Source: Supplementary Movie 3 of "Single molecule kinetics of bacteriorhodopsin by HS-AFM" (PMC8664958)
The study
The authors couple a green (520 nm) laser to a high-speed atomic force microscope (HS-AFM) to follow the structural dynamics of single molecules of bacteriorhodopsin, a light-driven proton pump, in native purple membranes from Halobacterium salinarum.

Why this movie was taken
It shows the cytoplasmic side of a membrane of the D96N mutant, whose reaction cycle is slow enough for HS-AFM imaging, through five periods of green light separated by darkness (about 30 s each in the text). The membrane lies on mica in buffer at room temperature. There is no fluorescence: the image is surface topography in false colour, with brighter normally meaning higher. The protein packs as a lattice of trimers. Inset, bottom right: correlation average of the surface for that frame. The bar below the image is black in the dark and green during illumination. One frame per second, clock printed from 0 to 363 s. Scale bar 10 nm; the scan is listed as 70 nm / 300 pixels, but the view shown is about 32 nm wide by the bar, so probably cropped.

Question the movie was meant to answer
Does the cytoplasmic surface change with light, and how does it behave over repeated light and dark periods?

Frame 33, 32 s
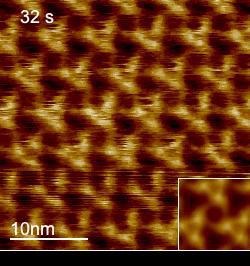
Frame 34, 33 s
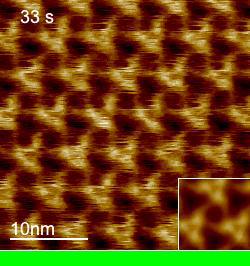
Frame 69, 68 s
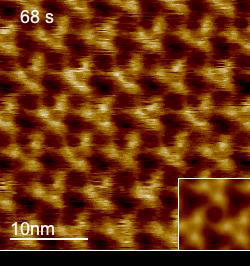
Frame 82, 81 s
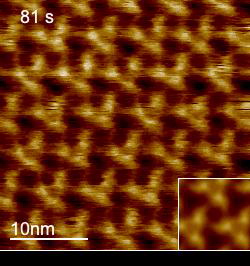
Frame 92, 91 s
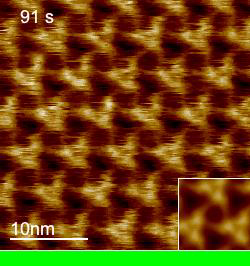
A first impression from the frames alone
A band of scan noise repeatedly comes just before the loops open, possibly giving a sub-frame clock for opening. Seen: at 32 and 153 s, rows with horizontal noise still show mostly resting, separated loops, while clusters above are filled. Below the band at 32 s the rows are cleaner and resting. At 212 s a noisy band lies below fuller uppermost clusters, and the notes record the same order at 270 s. So at four of the five light onsets, upward order appears to be resting, noisy but resting, then filled. Earlier notes treated the band mainly as a nuisance. Inference: the band may mark laser arrival, by a photothermal cantilever or feedback transient or a brief membrane response, and the distance from band to first filled cluster would be an opening delay. If the listed 70 nm frame takes the full second, a row or two is roughly a tenth of a second. Established: M forms in far less time in a single bacteriorhodopsin turnover, so such a delay would more likely reflect the excitation rate at this light dose, or a later step, than M formation itself.

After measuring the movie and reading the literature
Scan noise marks light switching, not protein opening
In three movies of one mutant, a brief band of scan noise appears at 13 of 14 moments when the green light is switched on or off, and in the one movie that shows it the band also covers the unresponsive side of the membrane, so it is most likely an instrument disturbance and not a step in the protein's opening.

What cannot be tested comes first: there is no laser trigger, bare-mica or power control here, so the cause of the band and the moment of light arrival remain unknown.

When green light reaches bacteriorhodopsin D96N, the cytoplasmic loops move and neighbours gather into filled clusters. The first reader saw scan noise just before clusters fill and proposed it as a clock for opening.

The band is real. It is in the switching frame at five of five onsets, and eight of the ten switching frames are among the twelve most banded of 364. The order is real on average: openness is 0.13-0.24 before the band, 0.16-0.26 in its first 40 rows, and 0.72 by 80-100 rows, against controls of 0.18 and 0.86. It is clear in three of five onsets. Frame 91 reaches only 0.37, and frame 213 has a noisy baseline.

The first reader missed that the same band appears at four of five light-offs; frame 183 has none. There the clusters stay filled through the band, so the band does not signal opening and does not by itself hide open loops. Movies 1 and 2, also D96N, have it at four of four switches, making 13 of 14. In the one onset of Movie 1 it crosses the extracellular patch, with noise 53.5 against a 99th percentile of 12.7, although the paper finds no light response on that side.

Against a universal switching artefact, the wild-type movies show it at none of ten switches, by a measure able to find it. Protein, frame rate, scan mode and perhaps laser dose all differ, so this cannot say why. A disturbance of lever, detector or feedback remains likeliest; heating by light and a mechanical or electrical knock are about equally plausible. A D96N-specific membrane response is unlikely but not excluded.

As a clock it is poor. The band lasts about 70-145 ms, half-opening falls near its end, and the five fits scatter from -5 to 70 rows. Time per row is uncertain by 1.7-fold, because the listed scan, Methods and noise correlation disagree. The lag could be waiting for photons: Figure 2g shows wild-type closed time ranging from about 1,000 to 40 ms with dose. That was not measured for D96N.

The paper already has the better measurement: a photodiode-timed D96N opening delay of 3.2 ms. Where read, it does not mention the band, and Figure 1 shows few band frames. The observation is sound, but it is most likely an instrument artefact of little biological interest.

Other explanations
1) A membrane or protein response specific to D96N. For: 13/14 in D96N, 0/10 in WT. Against: same band at light-off while clusters stay open (4 of 4), and over the extracellular patch (1 of 1 onset). Test needed: D96N on the WT settings; not available. Likelihood 0.08.
2) Random tip or scan noise. Against: 8 of 10 in top 12 of 364, p=3e-12. Likelihood <0.01.
3) The band hides already-open loops. Against: open clusters survive in 4 of 4 offset bands. It cannot be tested in the onset bands themselves. Likelihood 0.05 as the main reason for the order.
4) The 80-200 ms is the molecule's own opening delay. Against: the paper measures 3.2 ms for D96N (n=67, Fig. 3d), about one scan line. Likelihood 0.03.
5) Lag = waiting for a photon at low dose, or light arriving late in the band. Both remain and cannot be separated here. For the first: Fig. 2g shows WT closed time falling from about 1,000 ms at low light to about 40 ms at saturation, a range that covers this lag; not measured for D96N, and dose for these movies is not given.
6) Splice or display artefact. Against: registration shifts <1 px and no repeated frames.

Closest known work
PMC8664958 (source; opened, the only paper opened): same mutant and set-up. It already measures the light-to-opening delay with a photodiode (3.2 ms). It does not, where read, describe the switching band. Left as new: only the description of the band at 13 of 14 D96N switches, a technical note.
From abstracts only, not opened, leads not tests: PMC4901543 (laser light drives AFM levers photothermally; not about protein imaging); PMC7272457 (photothermal drive has hindered work on photo-sensitive materials); PMC8384876 (light-induced lever deflection used as signal).
The source's earlier HS-AFM references (26-32) did not appear in my searches and were not read, so prior mention of such bands cannot be ruled out.

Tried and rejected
Band specific to onsets: rejected, 6 of 7 D96N offsets have it. Chance noise: rejected. Band erasing open loops: rejected as main cause. One fixed delay: best-step fits 35, -5, 70, 45, 20 rows. Firm time per row from the listed 70 nm: rejected. Band in every movie of the set-up: rejected, 0 of 10 WT switches by a measure that finds it in D96N.

